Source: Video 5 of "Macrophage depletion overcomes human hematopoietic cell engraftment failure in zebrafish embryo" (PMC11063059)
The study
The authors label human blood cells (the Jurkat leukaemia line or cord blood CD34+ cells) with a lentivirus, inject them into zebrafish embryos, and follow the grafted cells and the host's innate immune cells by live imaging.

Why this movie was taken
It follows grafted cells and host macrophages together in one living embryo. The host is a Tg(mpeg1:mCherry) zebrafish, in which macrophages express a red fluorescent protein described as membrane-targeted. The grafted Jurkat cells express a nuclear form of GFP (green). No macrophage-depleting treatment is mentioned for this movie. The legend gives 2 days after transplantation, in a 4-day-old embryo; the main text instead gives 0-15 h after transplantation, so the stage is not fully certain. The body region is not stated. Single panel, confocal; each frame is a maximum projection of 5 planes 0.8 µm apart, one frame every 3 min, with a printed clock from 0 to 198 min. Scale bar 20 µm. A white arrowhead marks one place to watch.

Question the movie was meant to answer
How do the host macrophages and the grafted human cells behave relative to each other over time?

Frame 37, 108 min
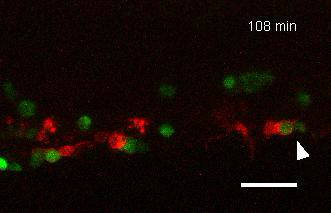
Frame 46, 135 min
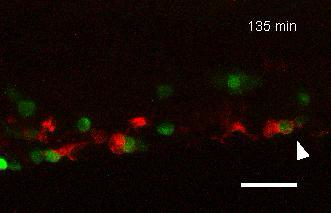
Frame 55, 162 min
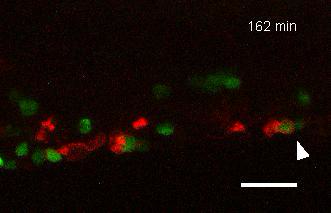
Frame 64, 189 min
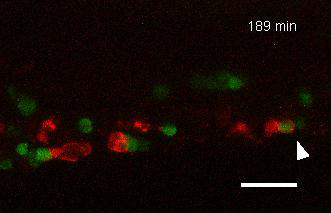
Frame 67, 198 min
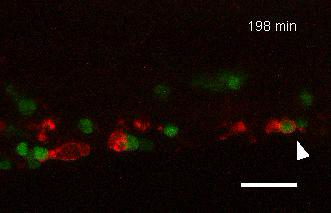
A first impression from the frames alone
Complete macrophage rim for about 100 min without visible loss of nuclear GFP. The frames show a complete rim from 96 to 198 min around a round nucleus whose GFP stays visible and does not clearly fall. Established knowledge: phagosomes commonly acidify within minutes to tens of minutes, and common GFP variants dim at low pH. Inference: this could be an unsealed deep cup, a phagosome delayed in maturation, or a live cell-in-cell state, with a pH-resistant GFP as a further explanation. The long plateau is more unusual than uptake itself and bears on whether enclosed grafted cells can survive.

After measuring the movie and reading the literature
One wrapped leukaemia nucleus stays green 100 minutes
In one zebrafish, one of three human leukaemia nuclei touched by macrophages was wrapped for about 100 minutes without its green label fading; whether the wrap is sealed, whether its contents are acidic and whether the cell is alive were not tested.

The tests that would settle this finding cannot be run on the movie: whether the wrap is closed in depth, whether its contents are acidic, and whether the human cell is alive. What remains is one event.

A macrophage that swallows a cell normally seals it in, acidifies it and digests it. eGFP dims in acid, so a green nucleus inside a macrophage is a crude pH gauge. The arrowhead nucleus does hold its GFP: -0.8 %/h from 99 to 198 min (95% -4.9 to +3.0), or -2.1 %/h relative to a free neighbour (-7.7 to +3.4). Those intervals still allow 8-13% loss.

Several measurements count against a strong reading. The nucleus had already dimmed by about 22% before the plateau. Two of the three macrophage-contacting nuclei I tracked faded, by 18 and 11 %/h; one nucleus away from red faded by 29 %/h. Fading and plateau therefore do not sort cleanly by macrophage contact, and focus was not controlled. Nucleus and macrophage did not move together more than the outside body did.

The rim is real but not shown to be complete. Red over the nucleus roughly doubles to triples and stays high, and averaged images give a ring with a darker centre. Only 7 of 12 sectors exceed every control value in all three windows, and two at the top have almost no contrast. Frame 33 is still one-sided; the rounded wrap begins at frames 34-36. An earlier covering at 33-40 min was lost, like the aborted cups of zebrafish microglia.

The paper shows this event to 117 min and calls it phagocytosis. Nothing I read there follows the engulfed nucleus further. Its label is eGFP joined to a histone H2B sequence, so brightness may outlast the cell's death; that is inference.

The nearest known work shows GFP in Jurkat cells falling as engulfed cargo acidifies. In fly embryos full acidification takes about 25 min, while zebrafish microglia stay about four hours with one neuron. I read this single event as a wrap whose contents had not strongly acidified: an unsealed cup (about 35%) or a near-neutral compartment (about 30%). Hidden GFP loss and projection overlap are each about 15%, a live cell-in-cell about 5%. Neither of the two other movies opened could test it. The video documents wrapping; it does not document killing or survival.

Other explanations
1. Acidified or partly acidified phagosome with loss hidden or already over (about 15%). For: 22% fall before the plateau while upR stayed steady; crosstalk up to about 15 units; display scaling unknown; chromatin-bound GFP may resist digestion (inference). Against: the plateau is well above the crosstalk, and pH 5-5.5 would cost 74-90% of eGFP light.
2. Macrophage over or under the nucleus in projection (about 15%). For: 5 projected planes; two sectors without rim contrast. Against: ring with darker core in averages over 34 frames, not seen round upR.
3. Live cell-in-cell, graft survival (about 5%). For: round, bright; lymphoblasts can be engulfed alive and a few exit. Against: most of those die, losing mitochondrial potential about 30 min after uptake; no viability marker, division or exit here; brightness of H2B-GFP is not life (inference).
4. Tracking switch between touching green bodies in frames 28-33: possible for identity, and could contribute to the early fall; it cannot make the later plateau, where the two bodies are tracked separately.

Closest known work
Nearest: PMC9184625 (opened). Jurkat-GFP engulfed by mouse macrophages loses GFP as cargo acidifies; apoptotic Jurkat-GFP alone keeps GFP for 90+ min. Same cell type and readout; differs in apoptotic cargo, mouse and population assay. Left as new: only one wrapped Jurkat nucleus in a live fish whose H2B-eGFP stays flat for about 100 min, cause unknown.
PMC7612538 (opened): fly embryo, uptake 5-7 min, maximal acidification about 25 min, after an initial lag. Same lag; shorter.
PMC9524573 (opened): zebrafish macrophages contact blood stem cells for up to 45 min, groom or engulf them; apoptosis only after full engulfment.
PMC4553390 (opened): zebrafish microglia, 27 min to engulf, about 251 min at the site.
PMC9674339 (opened): about 40% of zebrafish microglial cups abort.
PMC5617392 (opened): lymphoblasts engulfed alive, most die, a few exit.
PMC5124743 (opened): zebrafish microglia keep hours-long surface contact with U251 cells and engulf HT1080 cells.
PMC11024195 (opened): mCherry-eGFP reporter; eGFP pKa 6.
PMC4922577 and PMC7895829 (opened): no comparable time course in the passages read.

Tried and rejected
Co-movement of macrophage and nucleus as a test of internalisation came out negative: step correlation in x 0.32 for the enclosed nucleus, 0.35 for the body outside, 0.19 for upR. Small body outside as a bitten-off piece: a dim body is already above the nucleus from about frames 18-22, so a neighbouring cell fits as well. Video 6 as a quenching control: different cells, one time point, small bodies. f165 as a free reference before frame 34: rejected, it was itself under red early. Searches for H2B-GFP persistence in phagosomes found no direct match.

